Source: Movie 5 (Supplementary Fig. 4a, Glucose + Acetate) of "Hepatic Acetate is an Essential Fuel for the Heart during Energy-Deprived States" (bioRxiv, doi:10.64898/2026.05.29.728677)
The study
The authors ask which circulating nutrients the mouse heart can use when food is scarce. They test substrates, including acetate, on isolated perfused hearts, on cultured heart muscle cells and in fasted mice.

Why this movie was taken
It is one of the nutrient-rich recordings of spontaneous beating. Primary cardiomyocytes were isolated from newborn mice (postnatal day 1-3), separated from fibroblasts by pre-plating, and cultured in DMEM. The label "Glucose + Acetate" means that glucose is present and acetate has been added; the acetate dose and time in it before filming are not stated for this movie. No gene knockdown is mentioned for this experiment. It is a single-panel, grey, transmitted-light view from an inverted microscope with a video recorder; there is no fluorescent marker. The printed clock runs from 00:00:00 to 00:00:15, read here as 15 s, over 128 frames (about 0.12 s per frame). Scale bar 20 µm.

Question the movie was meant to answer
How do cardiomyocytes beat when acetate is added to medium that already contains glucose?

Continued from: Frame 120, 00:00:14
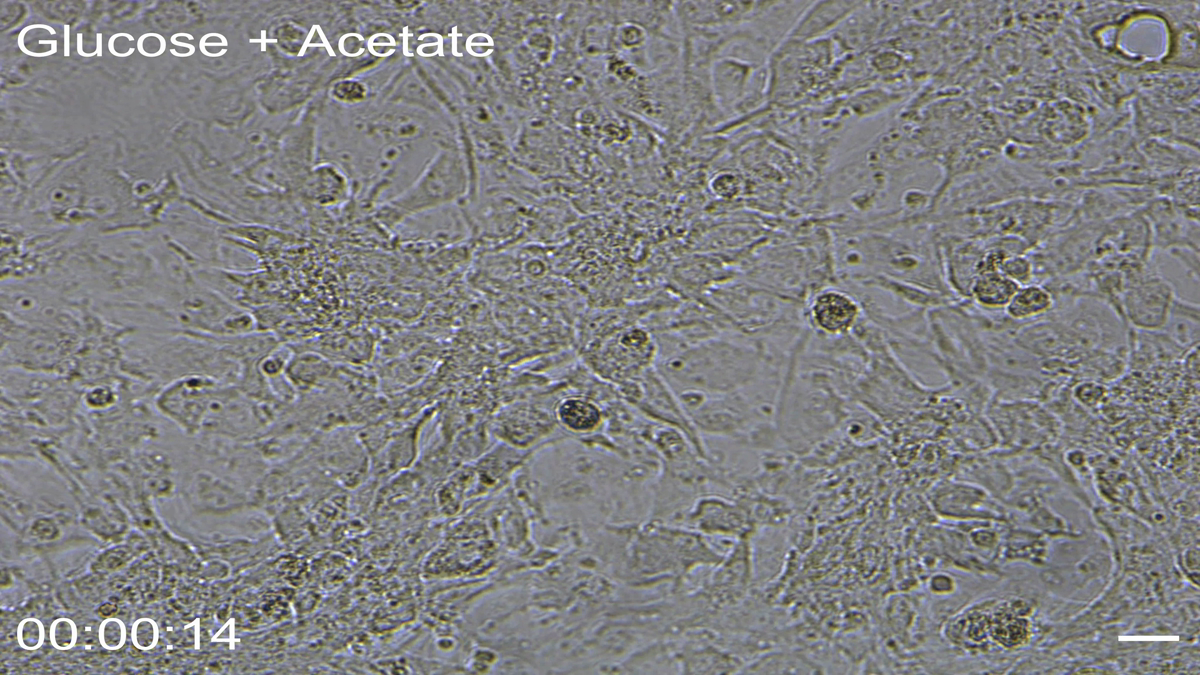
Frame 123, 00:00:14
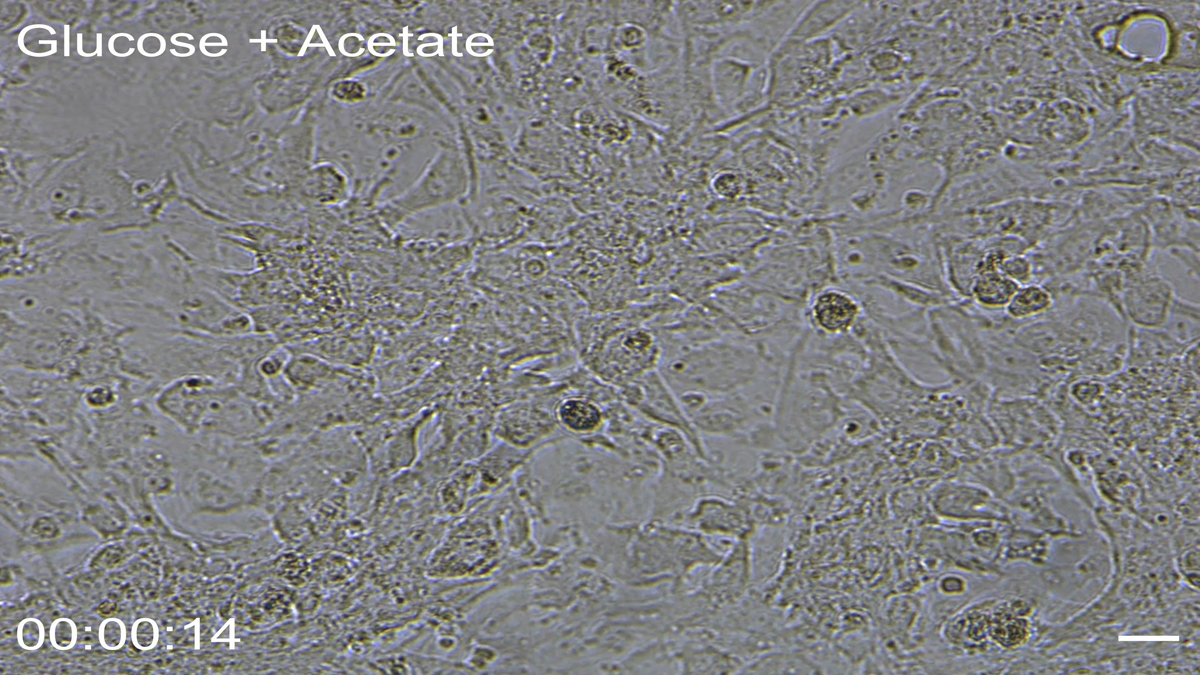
The cardiomyocytes release the previous contraction, shorten once more and relax again, all within about 0.36 s. The granular-capped cell springs about 1.4 µm away from the central band, is drawn fully back, then returns. The angular cell makes a similar movement of about 1 µm relative to the lower-left patch, while the dark round cell stays fixed. The small round cell springs out by about 3 µm, is drawn back by about 2 µm and returns, with the speck opposite moving about 1 µm each time. The round granular cell eases about 1 µm out of the neighbouring dense patch, so the release is shared.

This makes three shortenings of nearly the same size in the left and central tissue, about 0.24 s apart, while the small round cell's excursions read weak, strong, intermediate. The run favours steady firing near 4 per second, with similar calcium release per beat in the left and central cells, over a sheet-wide alternans, although two frames per cycle still cannot exclude another rate. Each relaxation is nearly complete, so calcium removal is keeping up; acetate's share of the energy remains unknown.

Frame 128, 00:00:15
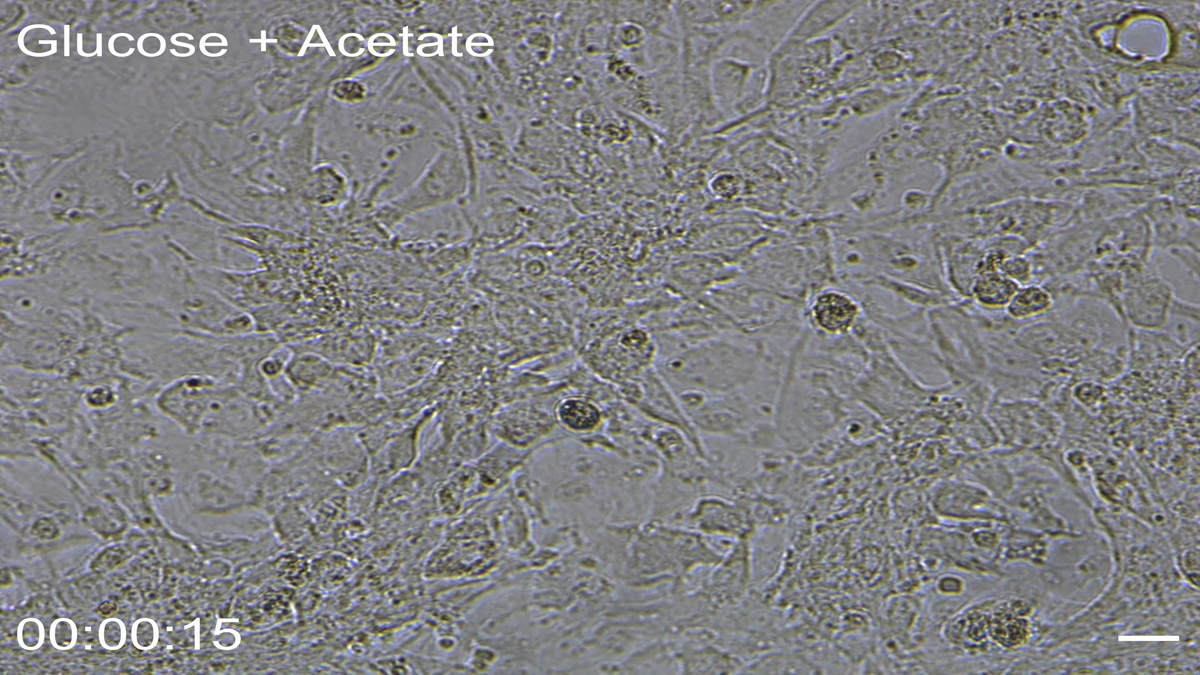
The cardiomyocytes shorten, relax fully, then shorten strongly, and the recording ends with the tissue still partly drawn in. On the first beat the granular-capped cell is pulled about 1 µm toward the band, while the angular cell moves about 0.6 µm and the small round cell about 0.5 µm. On the second all regions pull together: the cap by about 1.5 µm, the angular cell by about 1.2 µm toward the lower-left patch, and the small round cell by about 2.5 µm, while the dark round cell stays fixed. One frame later the lower-right and angular cells are still fully inward, but the band and left patch have partly let go. In the last view the band and left patch are drawn in again, and the small round cell is most of the way out.

The first two shortenings keep the 0.24 s spacing, and the rest suits the familiar offset between the two groups of tissue, caught around the end of one beat and the start of another. Slower relaxation in the lower-right and lower-left cells would also fit.

Contraction persists at 15 seconds without obvious fatigue. Beating is therefore compatible with glucose plus acetate, but without a metabolic readout acetate's contribution remains unknown.

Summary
Neonatal cardiomyocytes beat spontaneously in a nearly continuous sheet. The force appears to come from thick granular patches, while most flat cells between them hold still. Depolarisation probably triggers calcium release and actomyosin shortening; calcium removal then lets elastic elements restore length. The imaging shows only the mechanical part. Beating is present from the first second. Up to about 4 s, and again from 12 to 15 s, the left patch and central band shorten about every 0.24 s by a steady 1-1.4 µm, suggesting roughly 4 beats per second if the clock is true. The lower-right and lower-left tissue beats with them, but its excursions vary. Between about 4 and 11 s the two groups are often caught in different frames, and some movements are very small, so the rate there could lie between about 2.5 and 4 per second; there is no long quiet stretch. Every region keeps returning to full relaxed length, and contraction persists at 15 s without obvious fatigue. Shared timing favours gap-junction coupling, though mechanical pulling may contribute.

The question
This movie answers it partly. Cardiomyocytes given acetate with glucose beat fast and repeatedly across several patches and keep recoverable strength for 15 s. The rate is provisional, because two frames per cycle could disguise another rate or make steady beats seem to weaken, and regularity between 4 and 11 s stays unsettled. Two glucose-only fields from the same study, sampled just as coarsely, also beat, with dominant rates near 3.3 and 3.6 per second and more uneven gaps. Beating therefore does not need the added acetate. One field per condition cannot show whether acetate makes it faster or steadier, and without a metabolic readout nothing shows that the cells oxidise it.

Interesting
First, the left patch and central band act as one group and the lower-right and lower-left tissue as another. Often one is contracted while the other is relaxed in the same frame, and the reverse holds one frame later. This could mean a conduction delay below about 0.1 s, or slower relaxation in one group. I am confident of the offset, but not of its cause or of which group leads. Fast voltage and calcium mapping, with and without a gap-junction blocker, would test both.

Second, the lower-right excursions vary from beat to beat, often strong then weak, while the left and central tissue stays even. Local alternans from incomplete refilling of the sarcoplasmic reticulum is possible, but I think frames catching that tissue off-peak are more likely, because strict alternation did not persist. The small round cell used to follow it also creeps outward by about 5 µm, so its swings overstate force changes. Filming above 100 frames per second with a calcium dye would decide, and caffeine pulses would measure stored calcium.

Third, many flat cells stay still between beating patches. They may be surviving fibroblasts or quiescent myocytes, and might carry current or simply transmit tension. Their stillness is clear, their identity a guess. Staining the same field for troponin T, vimentin and connexin 43, then laser-cutting a bridging cell, would test these roles.

